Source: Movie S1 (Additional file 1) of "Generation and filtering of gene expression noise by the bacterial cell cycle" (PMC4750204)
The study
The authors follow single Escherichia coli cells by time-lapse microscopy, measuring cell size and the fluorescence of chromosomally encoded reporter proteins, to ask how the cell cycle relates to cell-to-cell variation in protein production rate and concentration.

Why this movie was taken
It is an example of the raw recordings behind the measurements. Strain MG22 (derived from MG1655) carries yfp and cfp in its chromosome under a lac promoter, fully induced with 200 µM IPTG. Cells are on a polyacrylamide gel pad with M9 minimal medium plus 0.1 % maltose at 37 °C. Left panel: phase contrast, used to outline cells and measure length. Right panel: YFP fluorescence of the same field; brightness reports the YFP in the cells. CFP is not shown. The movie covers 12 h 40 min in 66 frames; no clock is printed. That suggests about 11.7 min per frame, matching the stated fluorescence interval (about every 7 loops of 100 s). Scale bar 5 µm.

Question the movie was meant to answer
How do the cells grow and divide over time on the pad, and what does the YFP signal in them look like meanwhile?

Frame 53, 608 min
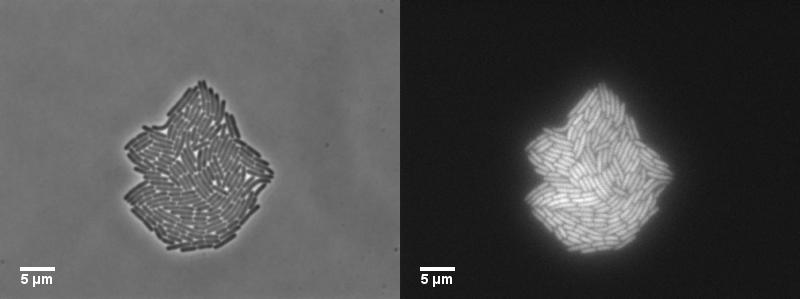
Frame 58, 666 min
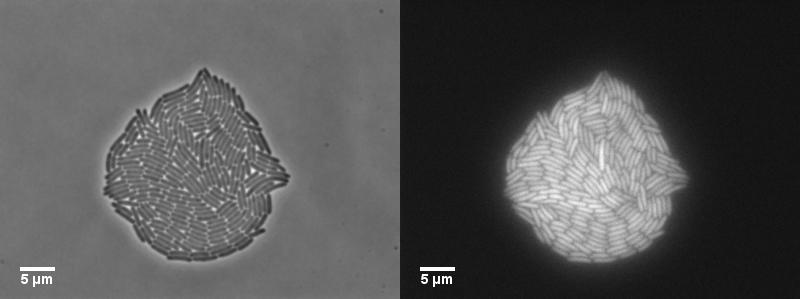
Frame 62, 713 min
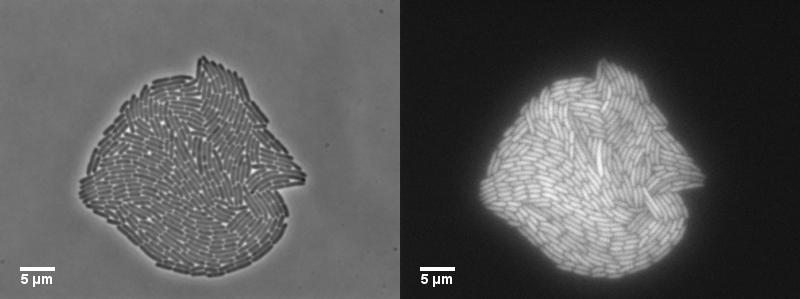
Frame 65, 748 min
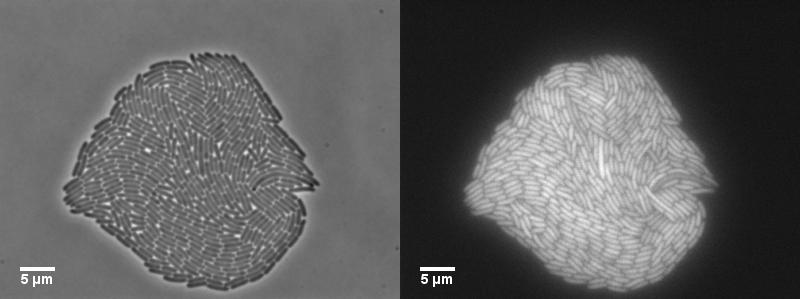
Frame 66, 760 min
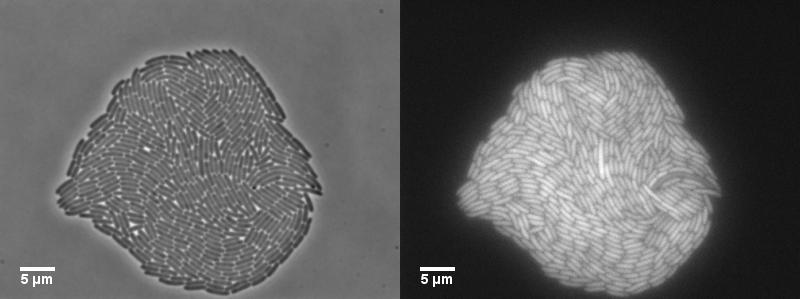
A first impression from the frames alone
One interior rod gains YFP while still elongating, then holds the excess as elongation nearly stops without visible division. Frames: at 608 min the rod matches its brighter neighbours. It stands out by 643 min and reaches about 20% above them by 655 min while lengthening from about 2 to 4 µm. It then keeps a steady excess while reaching about 5-5.5 µm and barely lengthens from 748 to 760 min, with no clear septum. Known: a stable protein's concentration rises if synthesis exceeds dilution or if dilution slows. Inference: the excess came before the slowing, so slower dilution alone cannot explain it. A synthesis burst, an extra gene copy from continued replication without division, or a burden or stress state that first raises expression and then slows growth would fit the order of events. The rod is also darker in phase contrast and at 643 min its lower half looks brighter, so tilt or overlap is a serious alternative.

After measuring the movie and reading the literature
One undivided bacterium brightens, then grows more slowly
In one E. coli colony, a single rod became roughly one and a half times as bright in a fluorescent protein as its neighbours within about an hour while lengthening normally, and only later slowed down, without visibly dividing.

The decisive tests cannot be run: there is no z-stack, CFP channel, DNA or stress marker, and no second movie. What follows concerns one rod in one colony.

In that rod the observation holds, with corrections. At frames 51-54 it is near ordinary in YFP (ratio 0.97-1.22). It stands out from frame 55 and is the brightest of 44-54 local ridge segments from frame 56. The raw excess is 22-29 %. Haze from the colony dilutes this; with three blur models the ratio is about 1.5-1.75 and z is 4.3-5.9. Local spread, 0.11-0.16, resembles the 0.15 concentration noise in the paper, which supports the scale.

During the rise the rod lengthened at colony rate, doubling in about 100 min, so slower dilution did not cause it. After frame 61 elongation fell to about a third, though it did not stop, while nearby tissue kept expanding. Estimated net YFP gain per length went from about three times balanced growth to about 0.3. The order is robust; those factors depend on the blur model.

Overlap or tilt is the main danger. The rod is always dark in phase, its lower part was brighter first, its top stays weaker, and its YFP profile widens by 10-20 %. Against it, width-integrated YFP climbs in all three thirds over the same frames, while phase contrast against neighbours does not deepen, and enlarged phase frames show one continuous outline. I keep overlap or tilt at about 0.2.

The cause is untested. Gene doubling is normal here and barely shifts concentration. Length explains at most a little: other long cells reach 1.27. Replication-blocked filaments lose relative growth rate and ftsZ-depleted filaments slow eventually, but the passages I read describe no earlier reporter surge. Rare SOS-expressing and filamented cells are known. Chance coincidence of high expression with a missed division remains possible at n = 1.

All five figures of the source were opened, with Methods and part of the supplement. None shows this cell. Methods say filamented or non-growing cells were removed, so it was probably not analysed. Both spontaneous filaments and expression outliers are known kinds; only the order in this one rod is fresh. The authors' CFP and three-height phase images, and the YFP courses of their other removed filaments, would settle whether it is real and general.

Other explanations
1) Tilt, lift or overlapped rods, about 0.2. FOR: dark in phase (lowest 0.2-2 % of ridge pixels); lower half brighter early (deblurred 277 vs 186 in frame 51); wider YFP profile later; deblurred ratio approaches that of stacking; the authors stopped movies when a second layer formed. AGAINST: a sliding second rod should give an advancing step, but all thirds rise together; phase contrast against neighbours stays at about -20 to -40 and slightly weakens; phase width stays 6.25-6.5 px. Not excluded. The needed z-stack does not exist here.
2) Extreme expression noise plus an unrelated missed division, about 0.2. One cell at z about 5 cannot decide.
3) Ordinary gene doubling alone, below 0.1. The paper's mean twofold step moves mean concentration by only about 4 %; with continued growth and replication copies per length stay level.
4) Slower dilution as cause of the rise, below 0.05: length grew at colony rate meanwhile. It may help hold the excess later.
5) Length effect: long cells are slightly brighter (r 0.13-0.45), which goes with a small part of the excess, but the other longest segmented cells reach only 0.93-1.27.
6) Crowding, nutrient, focus, bleaching or display scaling, below 0.05: neighbours do not follow.

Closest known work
Nearest by phenotype, PMC6133276 (opened, passages): ftsZ-knockdown filaments elongate, later slow and eventually lyse. Differs: induced, far longer; no reporter-first order in passages read.
PMC11666246 (opened, passages): replication-blocked filaments grow ever more slowly relative to size, filaments with many chromosomes do not. Differs: engineered; no preceding reporter rise in passages read.
PMC5061873 (opened, passages): physiology of FtsZ-deprived filaments.
PMC2994835 (opened, passages): rare cells with strong SOS-gene expression, some filamented. Differs: SOS promoters, not lac-YFP.
PMC5369309 (opened, passages): long lineages with constitutive YFP and length; filamentous cycles flagged and partly excluded.
PMC4750204 (source, opened): same strain; noise figures, filaments removed.
PMC3809394: found, not read (the reader returned a linked commentary).
Left as new: only the time order in one spontaneous case (YFP up, then elongation down). Only passages were read, so absence from print is not established.

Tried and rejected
Whole-cell segmentation missed the rod; its rows for the rod belong to a neighbour (ratios 0.69-0.95) and are discarded as measurements of the rod; ridge segments were used instead. The lateral-lane control named in the printed header of a check was not computed. Blur fits worsen in large colonies (rms up to 14). A second long rod near x 245-251, y 192-208 reaches 0.94-1.27 only. The sister cell before frame 51 could not be traced securely. My earlier wording that the rod is the brightest from frame 54 and brightens evenly was too strong and is corrected.

